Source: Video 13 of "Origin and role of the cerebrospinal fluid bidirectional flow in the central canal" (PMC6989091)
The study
The authors image cerebrospinal fluid in the central canal of the spinal cord of zebrafish embryos about 30 hours post fertilization (hpf), and combine imaging with modelling to study how the fluid moves, what it transports and what this means for development.

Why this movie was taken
Most of the study's flow movies use injected fluorescent beads; this one looks at the canal without any label. It is a single-panel lateral view of a live 30 hpf embryo by full-field optical coherence tomography (FF-OCT). Grey level reports structures that reflect or backscatter light because of differences in refractive index; processing (standard deviation over groups of camera images) favours signals that fluctuate over time. Labels mark the central canal and, below it, the notochord. Rostral is left, caudal right, dorsal up, ventral down. 10 Hz; printed clock 0.00 to 7.30 s; scale bar 20 µm. Genotype and whether the embryo was paralysed are not stated for this movie.

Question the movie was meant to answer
What can be seen inside the central canal without added labels, and how does it behave over time?

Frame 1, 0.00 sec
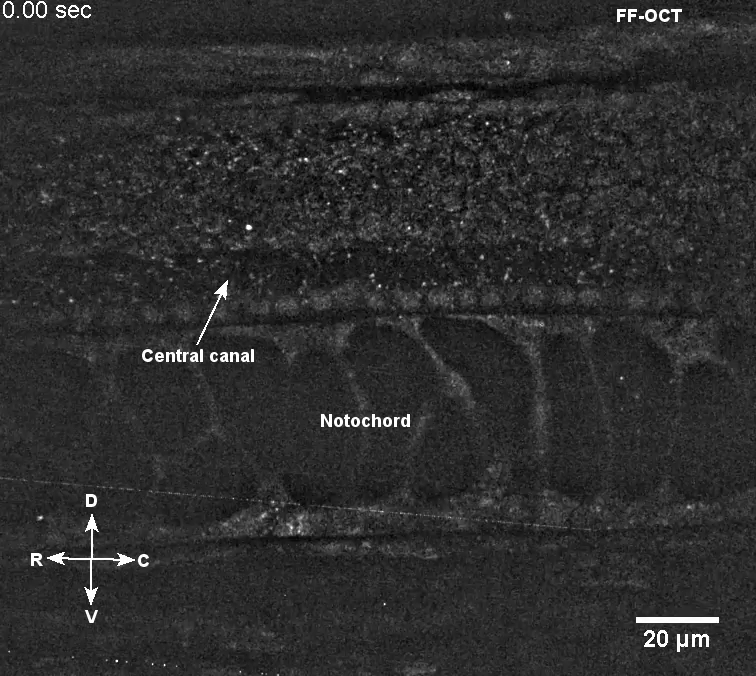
The embryo's central canal is a narrow, fluid-filled lumen in the ventral spinal cord. From other work at this age, motile cilia, mostly on ventral cells and tilted caudally, drive cerebrospinal fluid caudally along the ventral side. Because the canal is closed at its caudal end, the fluid returns rostrally along the dorsal side. Body contractions add transient displacements. The fluid also carries secreted vesicles and bathes the Reissner fibre, a thread of SCO-spondin that spans the canal by 24 hpf (PMC6089837). Here nothing is injected, so any tracers must be the embryo's own.

In this frame the canal is open, a weakly scattering band roughly 9 µm high, as expected for clear fluid. It is not empty: small bright scatterers lie within it, several close to the ventral wall. In earlier FF-OCT work such particles were thought to be exosomes and lipoproteins (PMC6143598), though some here may be cilia or apical membrane. Beneath it, a row of evenly spaced, rounded cells is probably the floor plate. The notochord's large, optically quiet vacuoles are separated by thin cytoplasmic partitions. Dorsal to the canal, the neural tissue is densely speckled, probably by organelles moving inside cells, since processing favours fluctuating signals. One frame cannot show flow; the test is whether the canal's scatterers travel, and in which direction at each height.

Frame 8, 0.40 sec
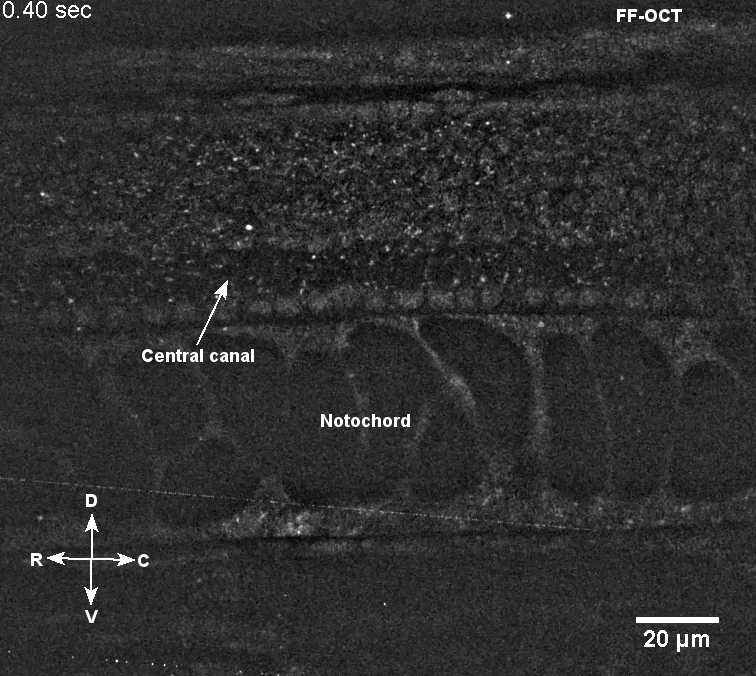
The canal's fluid moves rostrally along its dorsal side while the surrounding tissue holds still. In the dorsal 4 µm or so of the lumen, the scatterers shift together by about 0.35 µm from one 0.1 s image to the next and about 1.1 µm over 0.3 s, that is 3 to 4 µm/s toward the head. A displacement that grows steadily with time is drift, not Brownian wandering, and it matches the dorsal return flow known from other work. Ventrally the scatterers change places with no clear common direction yet.

The floor plate row and notochord partitions keep their positions, so no body contraction displaces the fluid here. A few scatterers near the ventral wall behave differently. A short, slightly elongated one just above the floor plate reappears at almost the same place throughout, which favours an anchored structure, probably a cilium or apical protrusion. Its beat, typically above 10 Hz in these embryos, would be too fast to resolve here.

Below the notochord, a reflective streak runs caudally at well over 100 µm/s between 0.00 and 0.30 s, probably blood cells in the dorsal aorta.

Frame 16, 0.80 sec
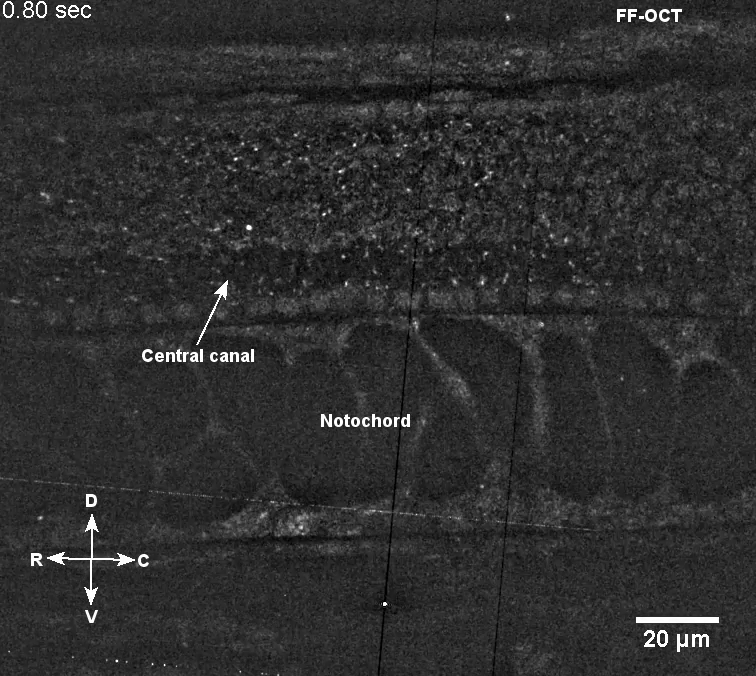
The dorsal return flow continues above a ventral wall that carries fixed structures. Scatterers in the dorsal part of the lumen keep drifting rostrally at about 3 to 4 µm/s; one covers nearly 2 µm toward the head between 0.50 and 0.80 s. The fluid therefore carries the embryo's own particles along the canal. In the ventral half, displacement is weaker and, on average, caudal at a few µm/s, as expected where cilia push, but few particles can be followed there.

Along one stretch of floor plate, three or four bright scatterers hold their positions through the whole interval, each varying in brightness and outline. They sit about 6 µm apart, close to the spacing of the cells beneath, and at least one is elongated and leans dorsally and caudally from its base. This extends the single anchored structure noted earlier to a row and strengthens the case for cilia, perhaps one per floor plate cell. Apical protrusions remain possible, since no beat is resolved. The notochord and floor plate stay in place, so there is still no contraction.

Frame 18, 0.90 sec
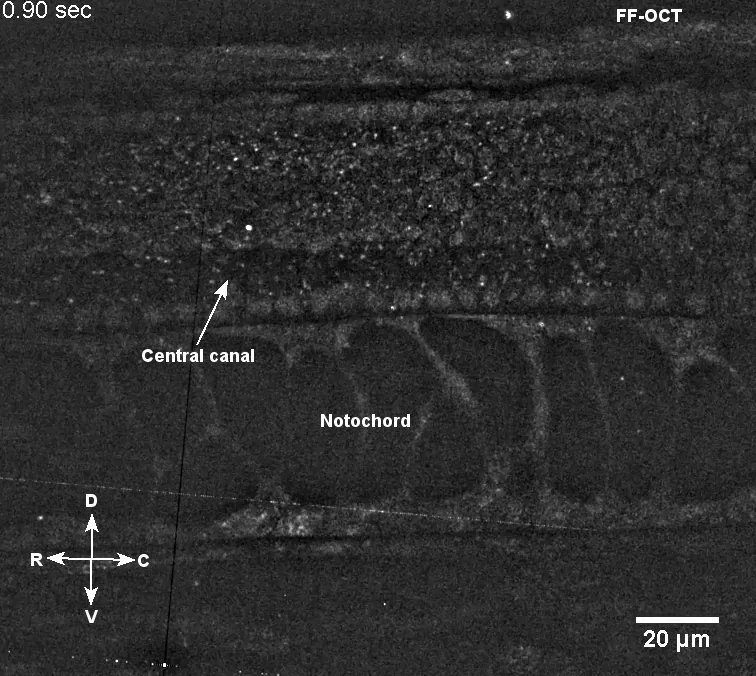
The ventral canal wall keeps its fixed structures over this 0.1 s, but their signals vary independently. In the row noted earlier, one scatterer stays bright just above the floor plate, while its neighbours fade to faint traces at about the same positions. Beating cilia could do this as their angle or position within the thin optical section changes, but so could ordinary flicker. A single step resolves no stroke, and protrusions are not excluded. The rounded floor plate cells stand out clearly, roughly 6 µm apart. That supports the matched spacing, though not yet one cilium per cell.

In the lumen, the dorsal scatterers together move rostrally by about 0.4 µm in this single step. For one particle that could be Brownian motion, but many shifting the same way, and by the same amount as before, fit the dorsal return flow at about 4 µm/s. The ventral scatterers show no reliable common step over so short a time. The still notochord and floor plate show no contraction.

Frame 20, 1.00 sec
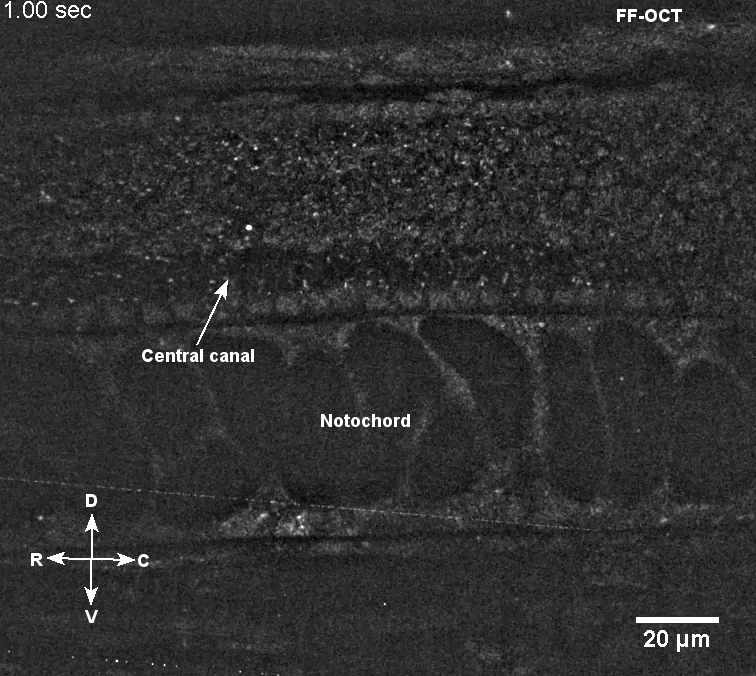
The floor plate again shows a fixed apical structure changing its signal without leaving its place. Above one cell, an elongated scatterer about 2 to 3 µm long, leaning dorsally and caudally, was faint at 0.90 s and is now distinct at the same position and tilt. Its rostral neighbour, about 6 µm away, and a pair farther caudally also stay put. The tilt matches that known for motile cilia here, so a cilium is the likeliest reading. Brightening alone does not show a beat, because a stroke above 10 Hz would be blurred or aliased at this sampling.

On the dorsal side of the canal, the scatterers again move rostrally together, by roughly 0.5 µm in this 0.1 s. That continues the return flow seen since the start, at about the same 4 to 5 µm/s; scatterers that shift less probably lie against the dorsal wall, where flow slows. The floor plate and notochord hold still, so there is still no sign of a contraction.

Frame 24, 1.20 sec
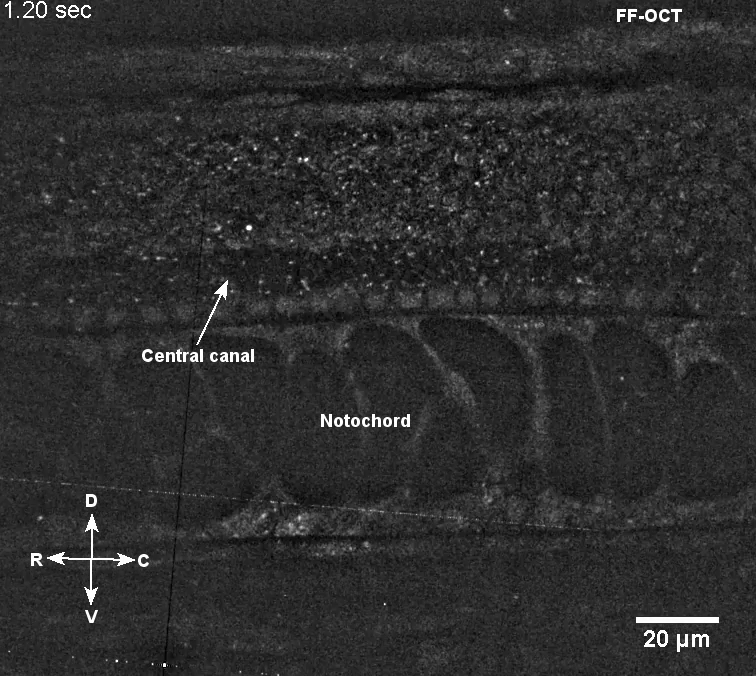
The canal's dorsal fluid keeps flowing rostrally while its ventral wall keeps its anchored structures. Over this 0.2 s the dorsal scatterers shift together by about 0.9 µm toward the head, twice their shift in 0.1 s. A steady 4 to 5 µm/s produces that doubling, whereas Brownian motion has no preferred direction, so this is the dorsal return flow. Close to the ventral wall, scatterers shift by a smaller amount the other way, caudally at 2 to 3 µm/s, though this average includes anchored structures and rests on few particles.

The elongated, dorsally and caudally leaning structure above one floor plate cell stays at the same place, distinct at first and weaker by 1.20 s, while several neighbours fade. This fits a cilium whose signal varies as it moves or changes angle, but ordinary flicker remains possible and no stroke is resolved. The floor plate cells appear as separate blocks about 6 to 7 µm apart, which makes their single-row arrangement clearer. The floor plate and notochord partitions do not shift, so contraction explains none of this movement.

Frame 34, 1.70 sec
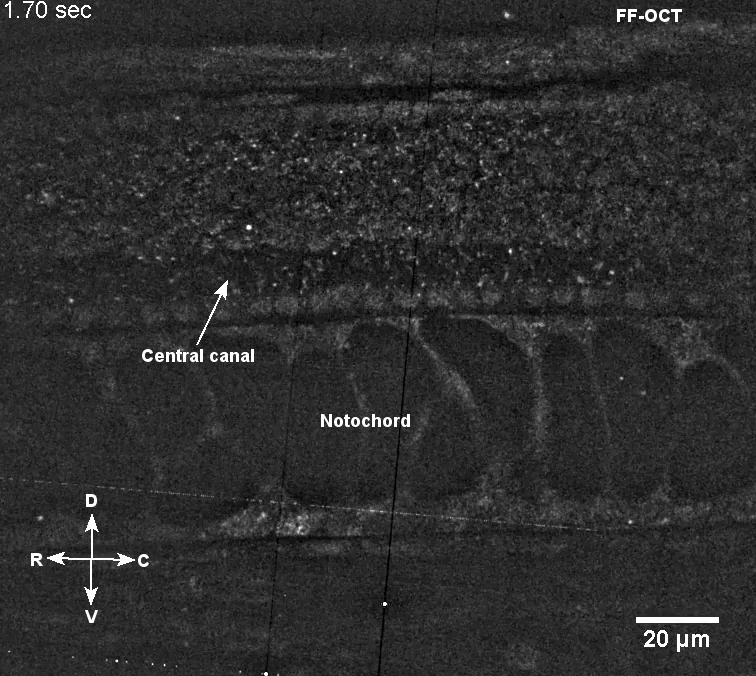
The dorsal return flow persists, and single particles now show it. Between 1.20 and 1.70 s the dorsal scatterers move rostrally at 3 to 4 µm/s, about 1.8 µm in all, and several keep their identity for over half a second while drifting toward the head. Fewer persist lower in the lumen, where particles probably mix in local vortices and leave the optical section. Other FF-OCT work reports just such bidirectional movement with vortices (PMC6143598).

Below the notochord, a reflective streak runs caudally from 1.20 to 1.50 s, covering some 70 µm at roughly 250 µm/s. Something that fast, there, is probably one or more blood cells in the dorsal aorta, which lies just under the notochord.

The ventral wall still carries small apical structures. By 1.70 s, two elongated ones about 6 µm apart rise steeply from the floor plate, consistent with neighbouring cilia, but their outlines vary too much to show a beat. Floor plate and notochord partitions keep their positions, so no contraction contributes.

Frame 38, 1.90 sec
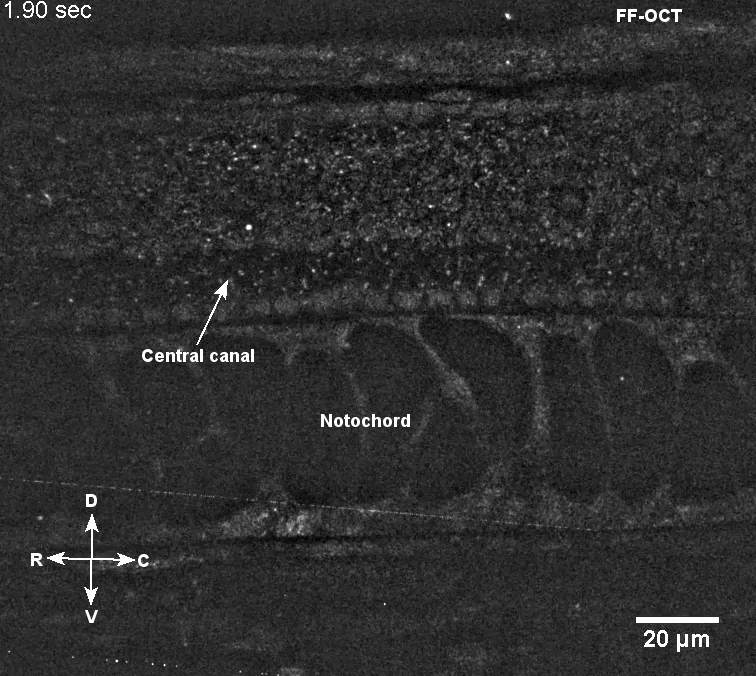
The floor plate keeps two neighbouring apical structures in place while the fluid above them flows. About 6 µm apart, both recur within roughly 1 µm of their earlier sites. The rostral one is short, steep and distinct at 1.80 and 1.90 s, while its caudal neighbour is weaker in between. A persistent base with a varying signal fits a cilium on each of two adjacent cells, but no stroke is resolved.

The dorsal scatterers move rostrally by about 0.9 µm in this 0.2 s, so the return flow holds near 4 to 5 µm/s. Individual bright particles can still drop out when they leave the section or their signal fades, without breaking this common drift. In the ventral half no reliable direction emerges over so short a time.

The notochord partitions and floor plate show no clear shift along the body axis and keep their overall pattern. The tissue is therefore still at rest, and the canal's movement belongs to the fluid.

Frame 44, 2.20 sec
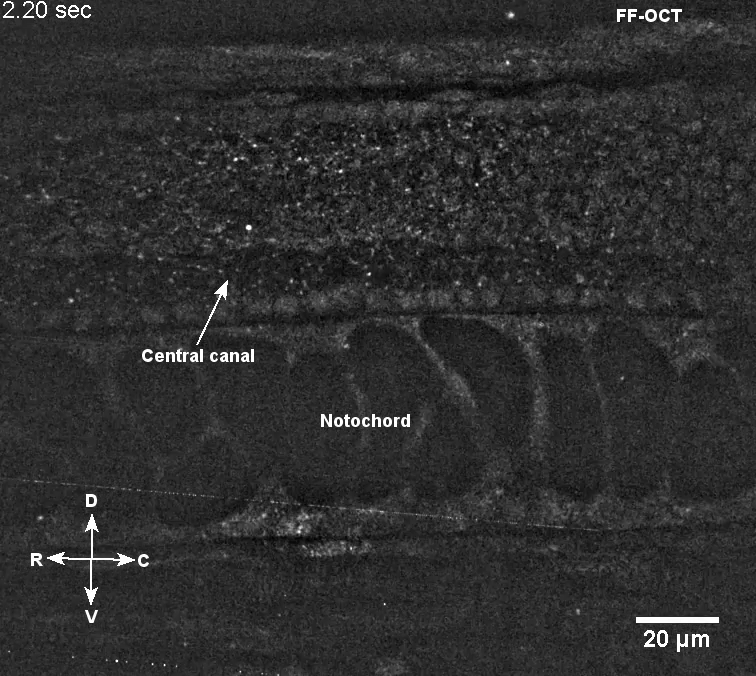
Two neighbouring floor plate cells keep their apical structures in place, but the part visible in the optical section shortens. At 1.90 and 2.00 s both appear as parallel rods about 3 µm long and 6 µm apart, leaning dorsally and caudally. By 2.10 s the rostral one is a compact spot at the same site, where it remains at 2.20 s, while the caudal one has faded. The shared tilt and fixed sites strengthen the case for motile cilia. Their bases, like most of the anchored sites around them, lie close to the borders between floor plate cells. That suits the known docking of floor plate basal bodies at the posterior edge of each cell (PMC11393834). A shaft swinging out of the thin section could leave only a spot, but no stroke is resolved.

The dorsal scatterers still drift rostrally at about 4 µm/s, one covering 1.4 µm between 1.80 and 2.10 s.

Beneath the notochord, a strong reflective streak appears at 2.10 s and lies slightly farther caudally by 2.20 s. It is probably blood cells entering this stretch of the dorsal aorta, since the notochord itself keeps its outlines.

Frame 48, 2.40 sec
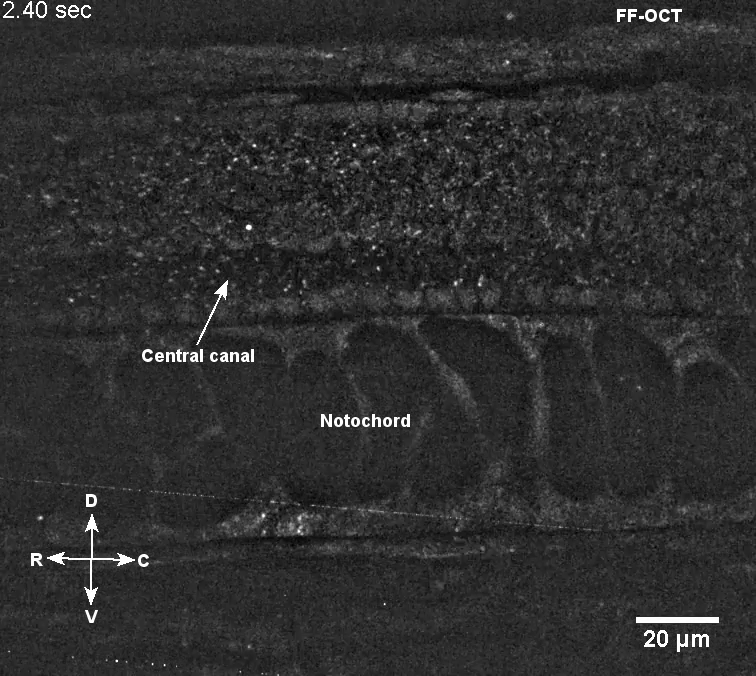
The floor plate's anchored apical structures return at their old sites, as attached cilia would and drifting particles would not. The rostral one of the pair, a compact spot at 2.20 s, is a faint rod at 2.30 s and a brighter, shorter one at 2.40 s. Its caudal neighbour, almost lost before, reappears at 2.30 s as a thin rod about 4 µm long leaning dorsally and caudally, then weakens again. By 2.40 s a third structure is bright about 6 µm farther rostrally. The neighbours do not vary in step, which argues against a uniform tissue movement, though no stroke is resolved.

Beneath the notochord, the reflective streak runs on caudally, advancing more than 20 µm in this 0.2 s. That speed, direction and place fit blood cells carried along the dorsal aorta, while the notochord partitions and floor plate stay as they were.

The dorsal scatterers still shift rostrally, but by only about 0.3 µm here, so the return flow is slower or poorly sampled in so short a window.

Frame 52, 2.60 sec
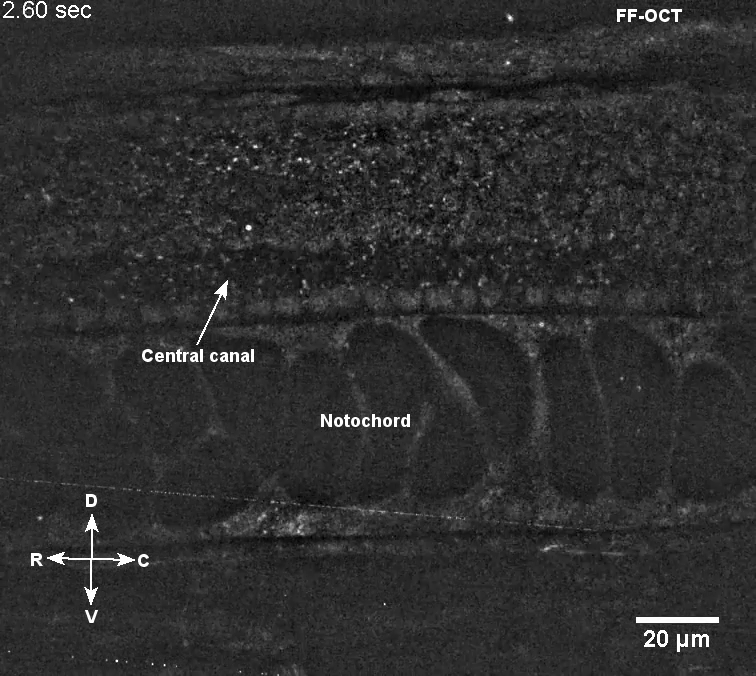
Blood cells probably stream along the dorsal aorta beneath the notochord. The reflective streak noted earlier lies progressively farther caudally at 2.40, 2.50 and 2.60 s, advancing on average more than 100 µm/s. Arterial blood runs caudally there, and aortic red cells at 24 to 28 hpf average about 190 to 610 µm/s (PMC8589177), so the direction fits and the speed is of that order. The notochord's partitions and the granule just below the floor plate stay in place, so no tissue movement is needed to explain the streak.

The floor plate's cilium-like structures weaken, but their sites persist. The pair that were bright just above neighbouring cells at 2.40 s lose most of their signal by 2.50 s, and by 2.60 s dim traces mark the same places, still about 6 µm apart. A similar scatterer brightens at 2.50 s on the ventral wall about 25 µm farther caudally, then fades almost in place, so such structures are not confined to the first row. No stroke is resolved.

In the dorsal lumen, scatterers continue rostrally at about 2 µm/s on average, one at nearer 6 µm/s.

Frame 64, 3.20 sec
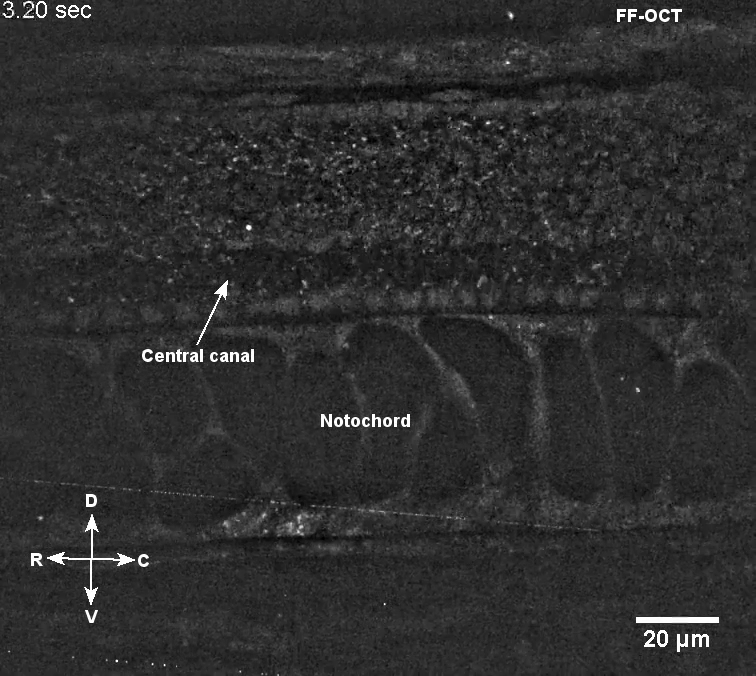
The canal's dorsal fluid still flows rostrally past anchored structures on the floor plate. One dorsal particle covers about 2 µm toward the head between 2.70 and 3.00 s, roughly 7 µm/s, while others closer to the dorsal wall crawl at about 2 µm/s. Slower particles beside the wall are what viscous flow predicts.

The floor plate keeps at least one apical structure at its site; by 3.20 s it is a broader, elongated signal leaning dorsally and caudally. From about 2.80 s the recording carries over much of each previous image, even where there is no tissue signal, so staying put is weaker evidence of anchoring than before and measured speeds are lower limits. This site was already fixed in the earlier, freely changing images, so a cilium remains the likeliest reading. About 28 µm farther caudally, a tilted scatterer in mid-canal also marks a site occupied since the start.

Beneath the notochord, the reflective streak leaves this stretch caudally by 2.80 s, as a passing group of blood cells would.

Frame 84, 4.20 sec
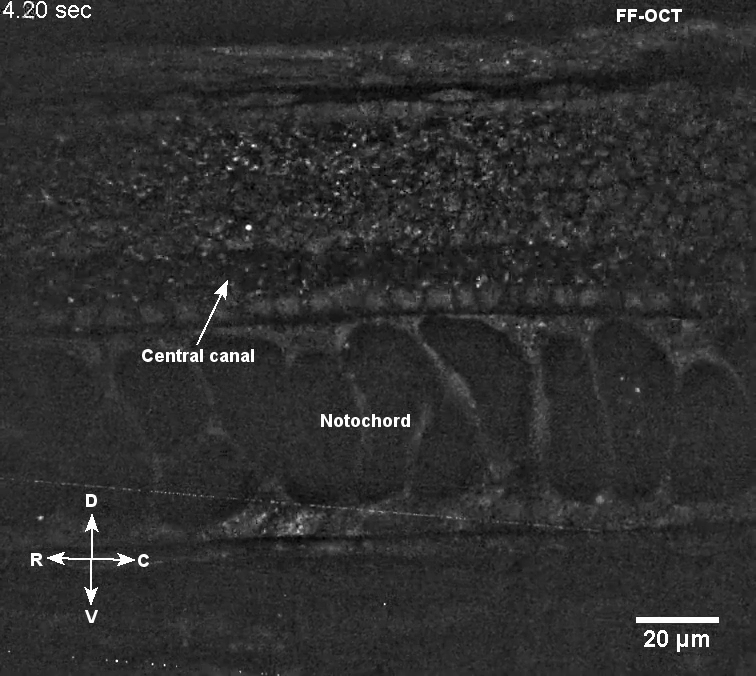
The dorsal return flow goes on while the floor plate holds its clearest cilium-like structure in place. One dorsal particle moves about 2.4 µm rostrally between 3.50 and 4.10 s, near 4 µm/s; others close to the dorsal wall advance only about 1 µm in the second. These speeds are lower limits, because much of each image is carried over from the one before.

The shaft above the floor plate is a broad, dorsally and caudally leaning signal until 3.60 s, narrower with a bright base at 3.70 s, broad again at 3.80 s, and mostly compact spots by 4.20 s. A neighbour about 6 µm caudally becomes distinct at 3.70 s and again at 4.00 s. A fixed base with a changing shaft fits a motile cilium in a thin section, but no stroke is resolved.

About 28 µm farther caudally, the tilted scatterer in mid-canal stays at the site it has held since the start, so it is probably tethered, perhaps a cilium's distal part. The notochord and its granules keep their places, giving no sign of contraction in the image plane.

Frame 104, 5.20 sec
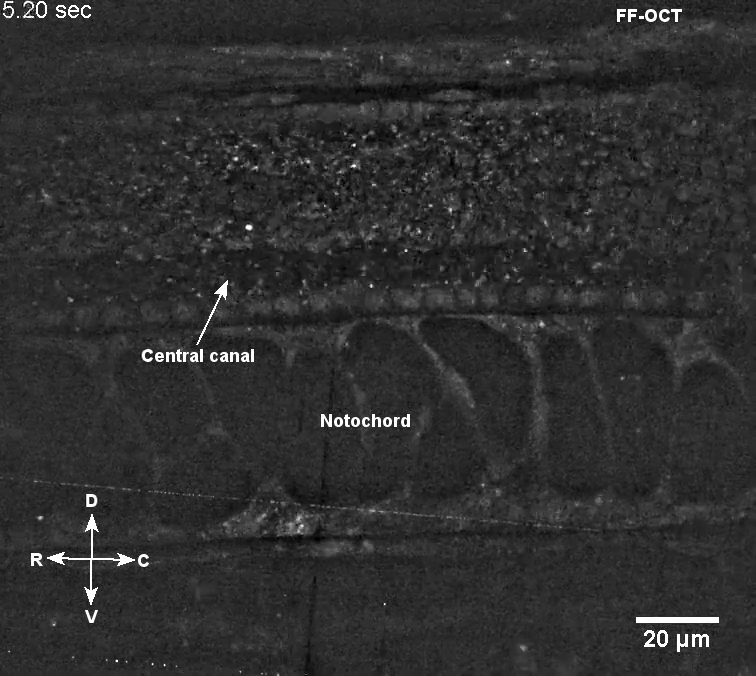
The floor plate keeps its clearest cilium-like structure at its site for a further second, within about 1 µm, although its shaft has shrunk largely to a bright spot near the cell apex. The tilted scatterer in mid-canal about 28 µm caudally also returns: at 4.70 to 5.00 s it is bright and elongated, then weakens. Both sites were fixed before much of each image began to be carried over, so tethering, probably as cilia, is still the best reading, but no stroke is resolved.

The dorsal fluid continues rostrally. One particle can be followed through almost the whole interval, moving nearly 4 µm toward the head between 4.20 and 5.10 s, about 4 µm/s, while neighbours at the dorsal wall lag. So the return flow has a clear direction even in single tracks.

The number of bright scatterers in the lumen hardly changes through this second, so the canal is neither filling nor clearing. The notochord partitions hold their positions, giving no sign of contraction in the image plane.

